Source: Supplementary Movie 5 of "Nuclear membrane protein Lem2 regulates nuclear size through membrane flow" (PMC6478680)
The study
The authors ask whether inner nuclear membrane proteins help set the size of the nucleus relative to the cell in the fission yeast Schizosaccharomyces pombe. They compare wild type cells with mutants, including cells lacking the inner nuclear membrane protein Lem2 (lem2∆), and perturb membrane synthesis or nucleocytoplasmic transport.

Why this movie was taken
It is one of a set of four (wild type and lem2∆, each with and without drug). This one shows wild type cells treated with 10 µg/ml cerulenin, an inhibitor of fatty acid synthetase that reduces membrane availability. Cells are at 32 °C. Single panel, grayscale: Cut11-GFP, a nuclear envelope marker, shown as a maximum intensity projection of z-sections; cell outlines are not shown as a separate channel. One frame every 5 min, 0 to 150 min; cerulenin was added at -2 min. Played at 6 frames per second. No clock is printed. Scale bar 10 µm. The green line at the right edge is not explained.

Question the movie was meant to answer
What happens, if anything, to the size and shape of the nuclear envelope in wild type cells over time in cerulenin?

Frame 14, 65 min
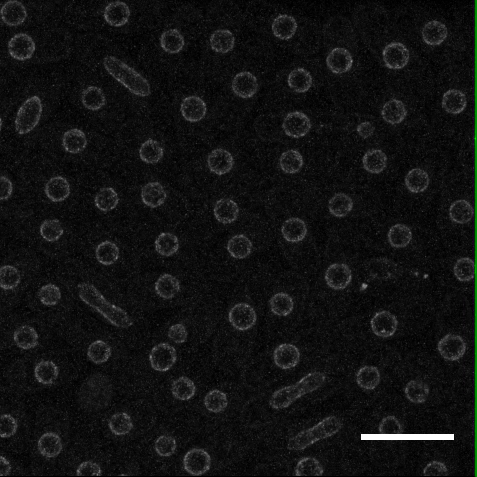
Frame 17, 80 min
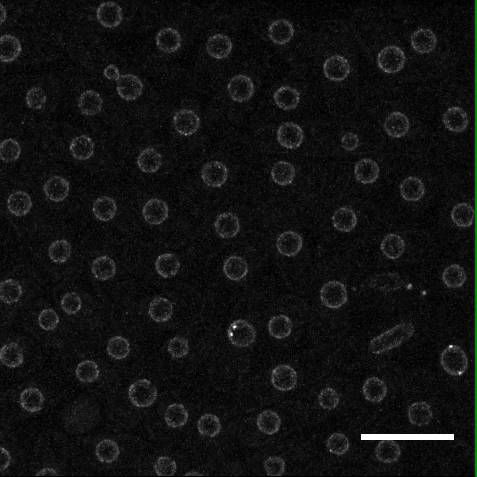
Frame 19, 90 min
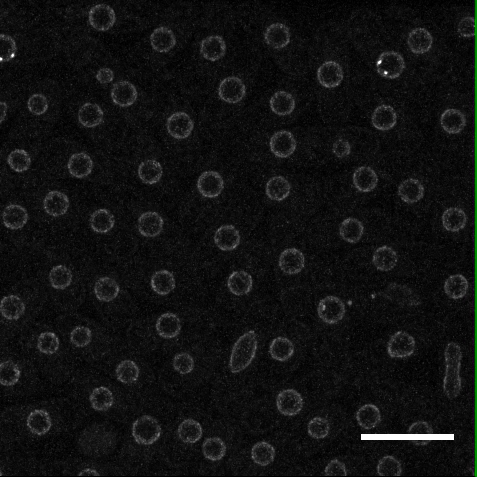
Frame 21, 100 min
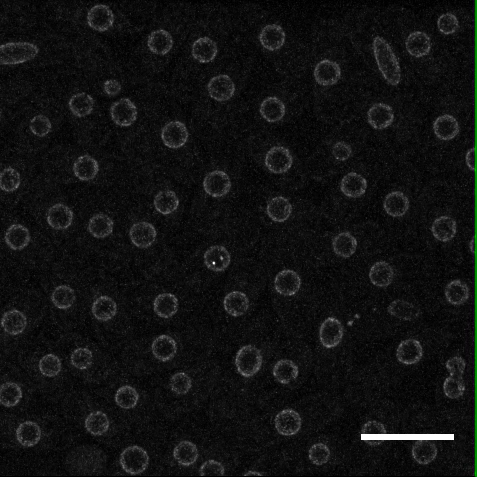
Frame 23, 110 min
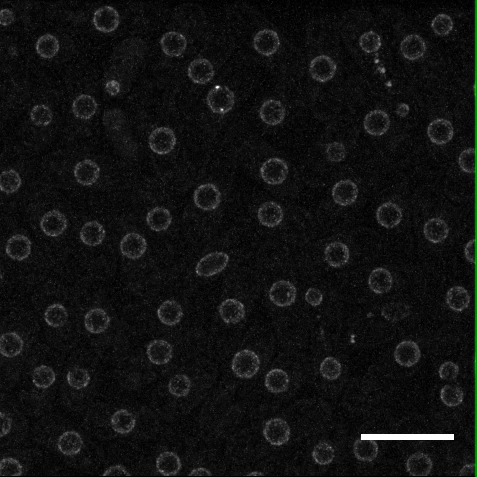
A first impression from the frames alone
Late divisions seem to lose nuclear volume, not just share it unequally. Seen: outer diameters in the notes are about 2.9/2.0 µm (65 min) and 2.9/1.7 µm (80 min), against 2.3/1.4 (110 min), 2.1/1.5 (about 115 min) and 2.35/1.35 (140 min). Summed diameter cubes are about 32 and 29 early, but about 15, 13 and 15 late. The late sums are even below one typical 2.7 µm interphase nucleus (about 20). Two pairs at 100-110 min are intermediate (about 18-20). Established: in normal closed mitosis total nuclear volume is roughly conserved while surface rises. Inference: a membrane-limited nucleus may have two outcomes. It can keep its contents, resist the spindle and retract, or it can shed nucleoplasm by leakage, export or transient rupture and then divide with the surface it has. Losing volume would be a way of completing anaphase without new membrane. Different starting sizes of the mothers and poor resolution of small nuclei are the main caveats, although blur would overestimate the small daughters.

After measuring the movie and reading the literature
Membrane-starved nuclei lose volume when dividing
In one movie of fission yeast starved of new fatty acids, all eight nuclear divisions measured after about 100 minutes gave daughters holding together only about two thirds of the mother nucleus's volume, while 23 of 24 untreated or earlier divisions stayed between 0.86 and 1.29 of it (one was 0.85).

No marker of nuclear contents exists in these movies, so leakage, rupture and export cannot be told apart. What can be measured is volume and surface.

In normal closed mitosis the nucleus gains surface and keeps its volume. In untreated Movie 6, 11 of 11 divisions do so: volume ratio 1.06, surface ratio 1.32. In cerulenin (Movie 5) nine divisions at 55-80 min still average 1.07. The unequal 65 and 80 min pairs share volume badly but sum to 1.04 of their mothers.

From 100 min on, 8 of 8 measurable divisions lose volume: mean 0.66, range 0.54-0.85. One early division also reads 0.85, so this fit alone separates 7 of 8. A second edge measure gives late values of 0.50-0.76, all below the other 24 divisions (0.83-1.16). Late mothers are about 10% smaller, but each ratio uses its own mother, so the reader's main caveat fails.

Late daughters have 0.94 of the mother's surface. A nucleus that cannot gain surface must lose volume to become two spheres: 0.71-0.78 is expected, and 5 of 8 are clearly below, 2 match and 1 is above. Some membrane may remain on the strings of beads; on three strings measured, beads are far too small to hold the missing volume.

Six elongated late nuclei still hold about the mother's volume (0.96-1.09), and four daughter pairs measured 5 min after anaphase are already reduced. Earlier-drug anaphase outlines read 1.15-1.24, so part of the loss may begin before the split. Four of five readable tracks regain some volume, one almost all.

Movie 1 repeats the loss: five divisions by string keep 0.43-0.78, five that pinch keep 0.81-0.96, at overlapping times. This supports two endings, but the gap is narrow, sorting was by eye, and several pinch mothers were measured indirectly. In Movie 5 a bright bridge does not by itself predict loss, since four early divisions and one control have bright bridges and keep their volume.

The paper states that cerulenin slightly lowers wild type N/C ratio because of aberrant mitoses; Fig. 2a and Suppl. Fig. 9 show it, and Fig. 2c follows interphase cells only. The nearest paper opened, PMC4813296, shows that blocking fatty acid synthase stops mitotic nuclear expansion. What remains as new is the volume balance of each division and its two endings. Yam et al. 2011 could not be read.

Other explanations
Smaller mothers: ratios use each division's own mother; 4%.
Blur or fit error on small nuclei: against, simulated shells show nearly constant offset in both estimators, and two early pairs with a 1.4-1.6 um daughter still sum to 1.04; for, two smallest late daughters (1.1-1.2 um) are at the limit, though each is under 1.2 um3; 5%.
Volume in beads or Cut11-poor fragments: beads too small (three strings); unlabelled fragments not excluded; 7%.
Gradual shrinkage during anaphase rather than at the split: late anaphase outlines lack the 15-24% excess seen in earlier-drug ones, so a partial early loss is possible; 25% as a contributor.
Time in drug rather than mode: confounded in Movie 5. Movie 1 separates them with only 5 versus 5 and a gap of 0.03 (0.78 vs 0.81); four pinch mothers were measured 40 min early (m2p, m9p) or after retraction (m7p, m11p); an eleventh (m8p) had no mother measurement. Pinches there also lose a little (all below 1).
Crowding or light: Movie 6 is sparser than Movie 5; Movie 1 is less crowded than Movie 5 and shows the loss. Light dose not tested.

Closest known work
Nearest opened: PMC4813296 (Takemoto 2016; passages read). Same: a fatty acid synthase inhibitor stops the mitotic rise in nuclear cross-section and length, as it reports for cerulenin (citing Yam 2011). Differs: about failed chromosome separation; no daughter-sum volume or loss in the passages read.
PMC4728079 (Makarova 2016; passages read): 33% envelope growth in normal mitosis (32% here); S. japonicus does not expand and breaks its envelope in anaphase. No S. pombe volume loss in the passages read.
PMC6899009 (passages read): asymmetric nuclear division in untreated wild type is rare and N/C then corrects; no drug.
PMC9410708 (passages read): osmotic control of nuclear size; no drug-limited division in the passages read.
Search openings only: PMC2953530, PMC6037054, PMC11148042. Yam et al. 2011 could not be found in the collection and PMC3414397 could not be opened; Yam 2011 is the likeliest place for a prior report.
Left as new: net volume loss per division with surface balance and timing, and the two endings.

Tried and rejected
Threshold solid-of-revolution for daughters: low for late pairs (0.27-0.74) but also fails divisions conserved by ring fit (P80 0.34, P70a 0.56, P65u 0.67; control c8 0.85), so not used for daughters.
Convex hull: failed on one faint nucleus (P80 frame 15) and overestimates bent or dumbbell shapes (control c3 1.74).
Bridge brightness as a predictor: rejected, early and one control bridges are as bright.
Post-division tracking: many collapsed fits. In readable tracks sums rise again in A110 (5.7 to 8.2-8.7), B105 (6.6 to 9.2, close to its mother's 9.5), E125 (5.4 to 7.4) and F135 (4.8 to 6.1), but not in D115 (5.5 to 5.0). Loss is thus at least partly reversible in some cells, which also fits reversible efflux.
Bad fits dropped: second fit of one e5a daughter and of G135's small daughter (the latter raises its ratio from 0.66 to 0.76).
My first version said late values do not overlap any earlier ones, and that 6-7 of 8 lie at or below the constant-surface prediction; both corrected here.

